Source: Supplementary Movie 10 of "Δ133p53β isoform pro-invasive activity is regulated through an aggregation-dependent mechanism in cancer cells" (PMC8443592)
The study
The authors ask how the p53 isoform Δ133p53β behaves inside human cancer cells, and whether partner proteins such as the p53 relative ΔNp63α change that behaviour. One approach is fluorescence recovery after photobleaching (FRAP): a laser bleaches a small spot and the signal there is followed over time.

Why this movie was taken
It is the control of the FRAP set. H1299 lung cancer cells, which lack endogenous p53, were transfected with EGFP alone (green), not fused to any p53 isoform; companion movies show EGFP-tagged Δ133p53β with or without mCherry-ΔNp63α. Single-panel live confocal imaging, 512 × 512 pixels, 24 h after transfection. Methods: 5 s of imaging before the bleach, then 5 passes of 1 s at full 488 nm laser power on an oval region 3 µm across in the nucleus, then 30 post-bleach frames. The file has 40 frames; the exact frame interval is not stated, and no clock or scale bar is visible in the frames seen.

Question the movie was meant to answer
How does EGFP fluorescence in the bleached region, and in the rest of the cell, change over time around the bleach?

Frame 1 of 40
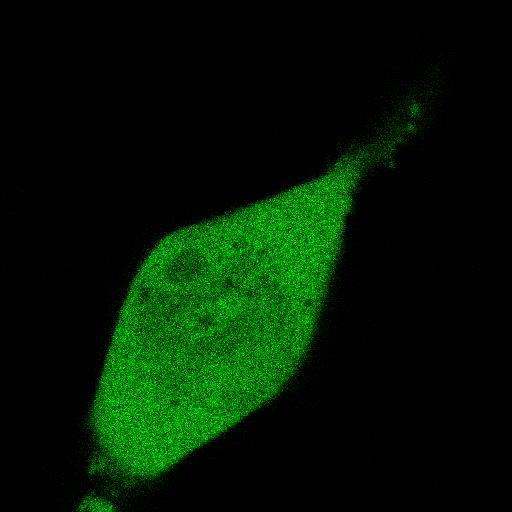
This H1299 lung cancer cell is filled with free EGFP, a small (about 27 kDa), inert protein with no known binding partner in human cells. In other cells it diffuses within milliseconds to seconds across micrometre distances. It also passes nuclear pores in both directions without a transport signal, but the nuclear envelope slows it about 100-fold compared with free diffusion (PMC5388937). Nucleus and cytoplasm are therefore two fast-mixing pools joined by a slow exchange, even where they look equally bright. The bleach will permanently destroy the fluorophores of EGFP molecules passing through a small nuclear oval. Any recovery must then come from unbleached molecules moving in, because new synthesis and maturation are far too slow. This sets the baseline for an untethered protein, against which Δ133p53β can be judged.

The cell is still in its pre-bleach steady state: EGFP spreads almost evenly through the spindle-shaped body and into its tapering process, with no bleached spot. The process looks fainter, probably because it is thin and fills less of the optical section. A rounded dim patch near one side is surrounded by a zone where EGFP is about as bright as in the cytoplasm; this could be a nucleolus inside a nucleus whose edge is hidden by the equal levels. The mottled central area, with its small dark spots, could then be organelle-rich cytoplasm, but without a DNA or membrane marker the nucleus cannot be placed for certain.

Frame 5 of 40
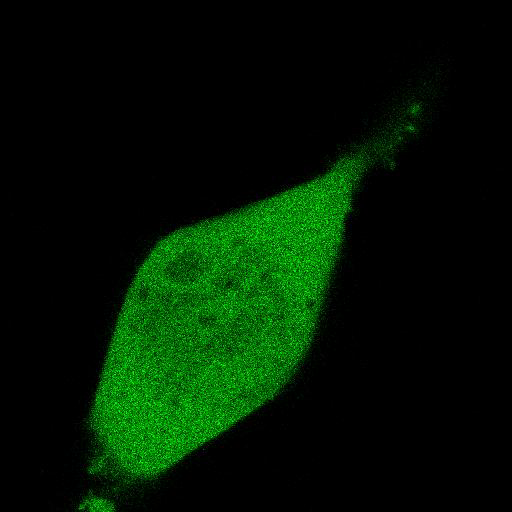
The EGFP pool stays at steady state through these five frames: the cell body, the process and the mottled central area keep about the same brightness, and no bleached spot has appeared. Individual EGFP molecules are presumably still diffusing throughout, but an even, balanced exchange leaves no visible trace, so mobility cannot be read until the bleach marks some of the molecules. The low-power scanning itself causes no obvious fading, which makes this a usable reference for later loss.

The rounded dim patch and the larger dark spots persist in nearly the same places. For a freely diffusing protein, a random local shortage should even out quickly, so their persistence supports the earlier reading that structures there exclude EGFP or take up volume. The smallest spots vary from frame to frame, but no more than noise, slight focus changes or organelle jitter could explain.

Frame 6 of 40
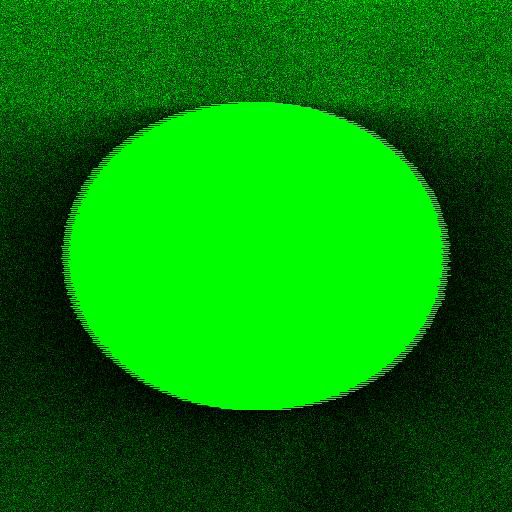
EGFP in the nuclear oval is now being bleached, and the loss already seems to reach past the oval. The saturated signal inside it is a detector overload from full laser power, not extra EGFP, so loss there cannot be read yet. The view is also magnified: if the oval is 3 µm across, the field spans only about 4 µm, so the cell has not changed shape.

If this pass was scanned from top to bottom, as is usual, its rows also record time. EGFP is bright in the rows before the oval, then dims on both sides as the laser crosses it, most strongly close to the edge. Past the oval, signal rises slightly but stays low. This fits EGFP mixing during the roughly 1 s pass: bleached molecules leave while unbleached ones enter and are bleached in turn, draining the surrounding pool. Stray light at the edge or detector sag after overload could add to the dimming.

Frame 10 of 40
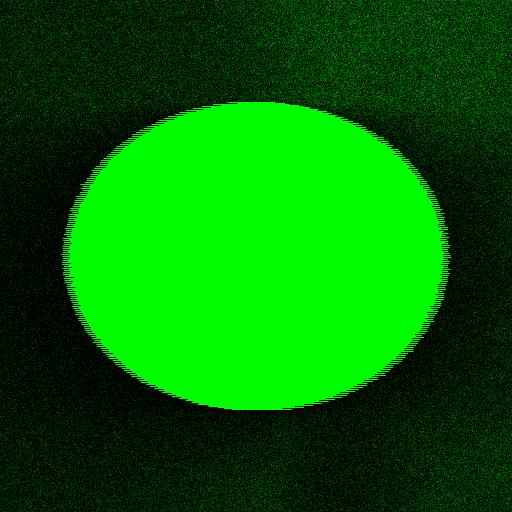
Repeated bleaching is draining the mobile EGFP pool around the oval, not only the molecules that were inside it at the start. In the rows scanned before the laser reaches the oval, EGFP signal falls by about 40% between the first and second passes, then by about 10–15% per pass, to roughly 40% of its first-pass level by the fifth. Detector sag within a pass cannot explain a loss in those early rows, so this strengthens the depletion reading. At typical EGFP diffusion rates, a molecule can cross this roughly 4 µm field within a pass, so fresh molecules probably keep wandering into the beam. Each later pass has fewer left to destroy.

The remaining EGFP becomes uneven: the two flanks ahead of the oval were equally bright on the first pass, but by the fifth one keeps nearly twice the signal of the other. Because they started equal, permanent exclusion of EGFP from the dimmer flank cannot explain the difference. That flank is probably part of a small, closed pool that the bleach is emptying, while the brighter one is fed from a larger reservoir. A barrier between them, such as the nuclear envelope, would fit. Recovery inside the oval still cannot be judged because the detector remains saturated.

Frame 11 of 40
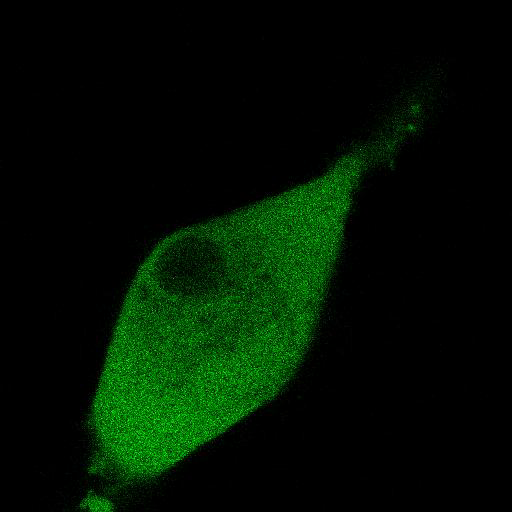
The bleach has emptied a whole rounded compartment of EGFP, and only a weaker loss has spread through the rest of the cell. The zone around the small dim patch, almost as bright as the cytoplasm before the bleach, now holds only about a quarter of its earlier signal and ends at a sharp border. The old dim patch is still there, as a still darker centre of about the same size. This fits a nucleus with a nucleolus: EGFP mixes quickly inside, so a small oval drains the whole nucleus, while the envelope holds back replacement. In breast cancer cells, bleaching part of the nucleus likewise darkens all of it when another mobile protein, CapG-GFP, is followed (PMC11455965). Without a DNA marker, nucleus remains the best guess, not proof. The oval itself is not outlined, but its 4 µm field held no cell exterior, so it was probably smaller than this compartment.

The cytoplasm keeps about 80% of its EGFP overall. The loss is deepest beside the compartment, on the side facing the process, where little more than half remains, and is slight at the opposite, lower end. Direct bleaching above and below the nucleus, or leakage during the passes, could both cause it. Some mixing happened during the passes and the switch to full view, so this frame is not a true time zero.

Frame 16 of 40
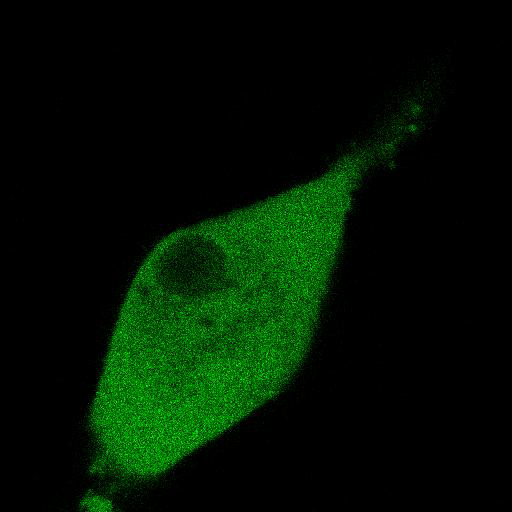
EGFP redistributes at two speeds. In the cytoplasm, unbleached molecules spread from the less depleted lower end while bleached ones disperse the opposite way: the upper body rises from about two-thirds to about three-quarters of its pre-bleach level, while the lower end slips slightly, to about 90%. Gain in one place and loss in the other mark this as exchange along the cell, since thickness should not change this way while the outline stays fixed. Averaged over the cytoplasm, signal climbs to about 86% of the pre-bleach level.

The rounded compartment refills much more slowly, from about 27% to 36% of its earlier level, so it stays dark and stands out more as its surroundings recover. Its border stays sharp, as expected when diffusion is fast on both sides and crossing is slow. That fits EGFP entering a bleached nucleus through its pores, and the darker centre again suits a nucleolus. A vacuole that simply excludes EGFP would not have held almost cytoplasmic levels before the bleach. Smaller dark spots shift or sharpen from frame to frame, probably through organelle movement or noise.

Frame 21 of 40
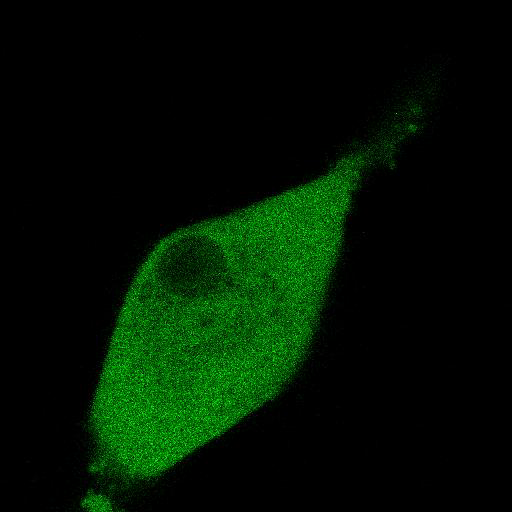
The cytoplasm as a whole has nearly finished recovering, but EGFP is still being shared out within the cell. Averaged outside the dark compartment, signal holds at about 86–87% of the pre-bleach level over these five frames. Underneath that flat average, the upper body still gains, to just over 80% of its pre-bleach level, and the lower end is close to 90%, so a shallow end-to-end gradient remains. The faint mottling in the central area was present before the bleach, so it more likely reflects organelles than trapped bleached EGFP. Nothing in the cytoplasm stays locally dark, so there is no sign of a large immobile fraction there, as expected for an untethered protein.

The rounded compartment keeps its size while slowly gaining EGFP, to about 40% of its earlier level. Exclusion alone would have kept its brightness relative to its surroundings unchanged by the bleach; instead it fell from almost equal to less than half and is now creeping back. A bleached compartment with slow exchange, most likely the nucleus, explains both. The incomplete recovery here reflects a barrier, and need not mean that EGFP is bound inside.

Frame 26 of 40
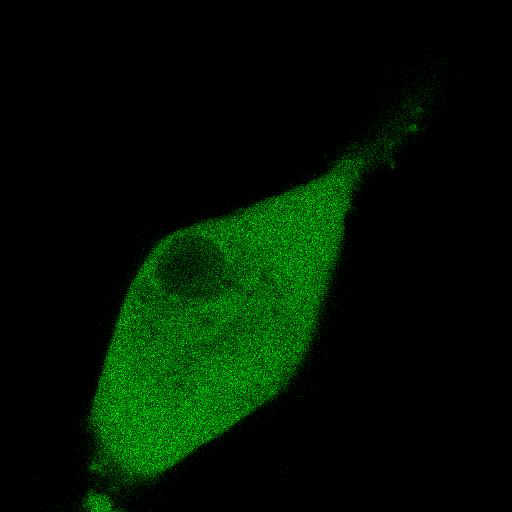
The total EGFP in the cytoplasm has settled, at about 87% of its pre-bleach level, but its distribution has not quite finished evening out. The upper body gains another one or two per cent and the lower end loses about as much, so the slight gradient keeps shrinking. The lower end is therefore better read as a reservoir still draining than as a thicker part of the cell. The flat average also shows little fading from the low-power scanning.

The rounded compartment continues its slow refill, from about 40% to about 43% of its earlier level, while keeping its size and edge. That is a slow phase of recovery, but it is confined to one bounded space, so slow entry through a barrier explains it better than EGFP bound throughout the cell. A sealed pool or a structure that only excludes EGFP would not gain signal. A thin rim of cytoplasmic EGFP separates the compartment from the cell edge, as it could for a nucleus lying to one side. The darker centre persists within it, again like a nucleolus.

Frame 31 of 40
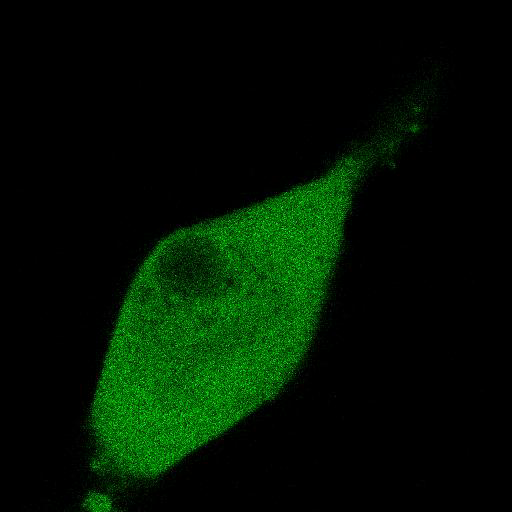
EGFP still seeps into the rounded compartment while the cytoplasmic average stays flat at about 87% of its pre-bleach level. Inside, signal is about 44% of the earlier level, and the gain is now so small from one frame to the next that only the longer trend shows it. The compartment is small beside the cytoplasm, so its uptake need not visibly lower the average outside. The end-to-end difference is now only a few per cent: lower end and upper body stand at nearly the same fraction of their pre-bleach levels. Cytoplasmic mixing is therefore close to complete, with no sign of EGFP slowly released from binding sites there.

The edge of the compartment looks softer in this frame, but its sharpness has varied by this much between earlier frames, so noise or a small focus change is the simplest cause. The slow gain is a separate, steadier change across the interior. Small dark spots beside the compartment change position or contrast between frames, probably as vesicles jostle or cross the focal plane. This suits organelle-rich cytoplasm pressed against a nucleus.

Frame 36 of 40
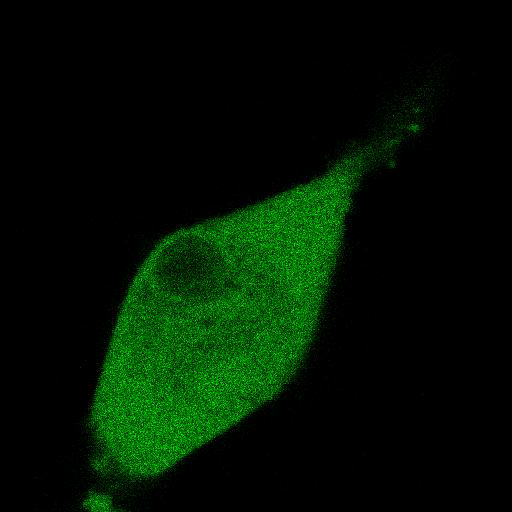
The cytoplasmic EGFP pool is almost level: the lower end and upper body stand within about three per cent of each other as fractions of their pre-bleach signal, and the overall average is unchanged. With no visible clock, I cannot turn this slow levelling into a rate.

The rounded compartment keeps gaining, to about 46% of its earlier level, and it still holds roughly half the signal of the cytoplasm around it. It has no plateau yet, so a final recovery level cannot be read. The edge looks sharper again without the compartment moving or changing size, which fits variation in focus or noise. Nearby dark spots still change position or contrast while the compartment stays put, so it is larger or more firmly held than they are, as a nucleus would be. The thin process is dimming gradually, and more than the nearby cell body. Dilution by bleached molecules can explain part of that; slow thinning or a small loss of focus may explain the rest. The small bright spots along it stay in place, perhaps thicker swellings or fine protrusions that hold more EGFP.

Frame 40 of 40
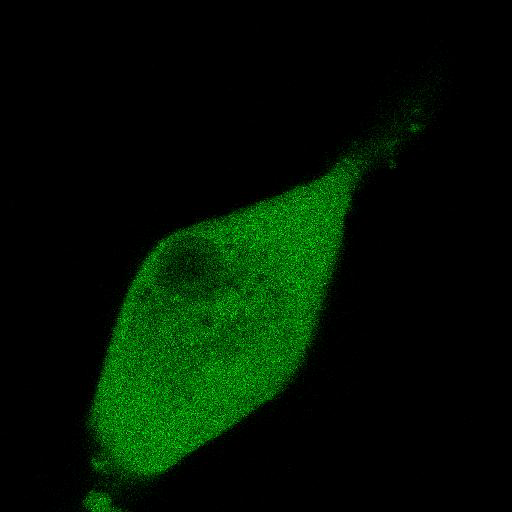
The movie ends with the cytoplasm nearly level and the rounded compartment still refilling. Lower end and upper body are now both close to 85% of their pre-bleach levels, so the bleach has become an almost uniform dilution of the cytoplasm. The compartment has reached about 48% of its earlier level, up from about a quarter just after the bleach, and is still only about half as bright as the cytoplasm around it. The thin process ends at roughly three-quarters of its pre-bleach level, a gradual loss that dilution alone may not explain.

For a freely diffusing protein, the bleach is thus quickly erased within each pool but persists between pools. If the compartment is the nucleus, this control carries a warning: a nuclear region that stays dark does not by itself show binding. A local bleached spot with bright nucleoplasm around it would point to slow or bound Δ133p53β; a uniformly dark nucleus would not. Because EGFP mixes during the bleach itself, mobility inside the compartment is high but gets no reliable rate.

The edge softens again on its inner side within earlier variation, while small dark spots beside it sharpen, which fits focus changes or organelle movement. They make the central mottled area more likely to be cytoplasm.

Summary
Free EGFP in this H1299 cell behaves as two fast-mixing pools with slow exchange between them. It filled the body and process steadily in frames 1–5 (about 5 s by the Methods). In frames 6–10, five 1 s passes destroyed fluorophores inside the oval, and signal ahead of the oval fell to about 40% of its first-pass level. Unbleached molecules probably kept entering the beam while bleached ones left.

By frame 11 a rounded compartment, probably the nucleus, had dropped to about a quarter of its earlier EGFP, while the cytoplasm kept about 80%, least beside the compartment and most at the lower end. The cytoplasmic average rose to about 87% by frame 20 and then held. Its gradient shrank more slowly, with lower end and upper body meeting near 85% only by frames 36–40. Later times in seconds are unknown.

The compartment refilled slowly, from about 27% to 48%, and was still rising at the end. The small dim patch of frame 1 did not grow: it persists as a darker centre of the same size, probably a nucleolus, and the zone around it went dark.

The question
The movie answers partly. Around the oval, EGFP falls during bleaching. In the rest of the cell, cytoplasmic signal is lowered and uneven at frame 11, recovers to an almost level dilution, and shows no sign of a large bound fraction. The compartment that most likely contained the oval recovers only partly by frame 40.

Inside the oval, recovery cannot be followed as a spot: the detector saturates, mixing occurs during the bleach, and the oval's position is not marked. No rate in seconds can be given.

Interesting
The bleach reveals a compartment that was hardly visible before it, because EGFP levels inside and out were nearly equal. A small bleached oval draining a whole nucleus, followed by slow refilling through pores, fits the roughly 100-fold slowing of EGFP at the nuclear envelope (PMC5388937) and whole-nucleus bleaching of CapG-GFP (PMC11455965). I am confident of the loss and slow refill, and moderately confident that this is the nucleus, which looks small for the cell. A DNA dye, an envelope marker and a longer timed recording would test it.

For the FRAP set, partial recovery in this compartment does not require binding. Comparing spots within one nucleus, corrected for loss of the whole nuclear pool, would separate binding from envelope exchange.

The bright rounded structure beyond the cell's lower end does not dim after the bleach as the body does. It may be a neighbouring cell's tip, or a bleb joined by a narrow neck that slows exchange. My confidence is low, because it lies at the field edge and seems to shift slightly. A wider field, a membrane dye and repeated bleaching of the body would show whether it drains.

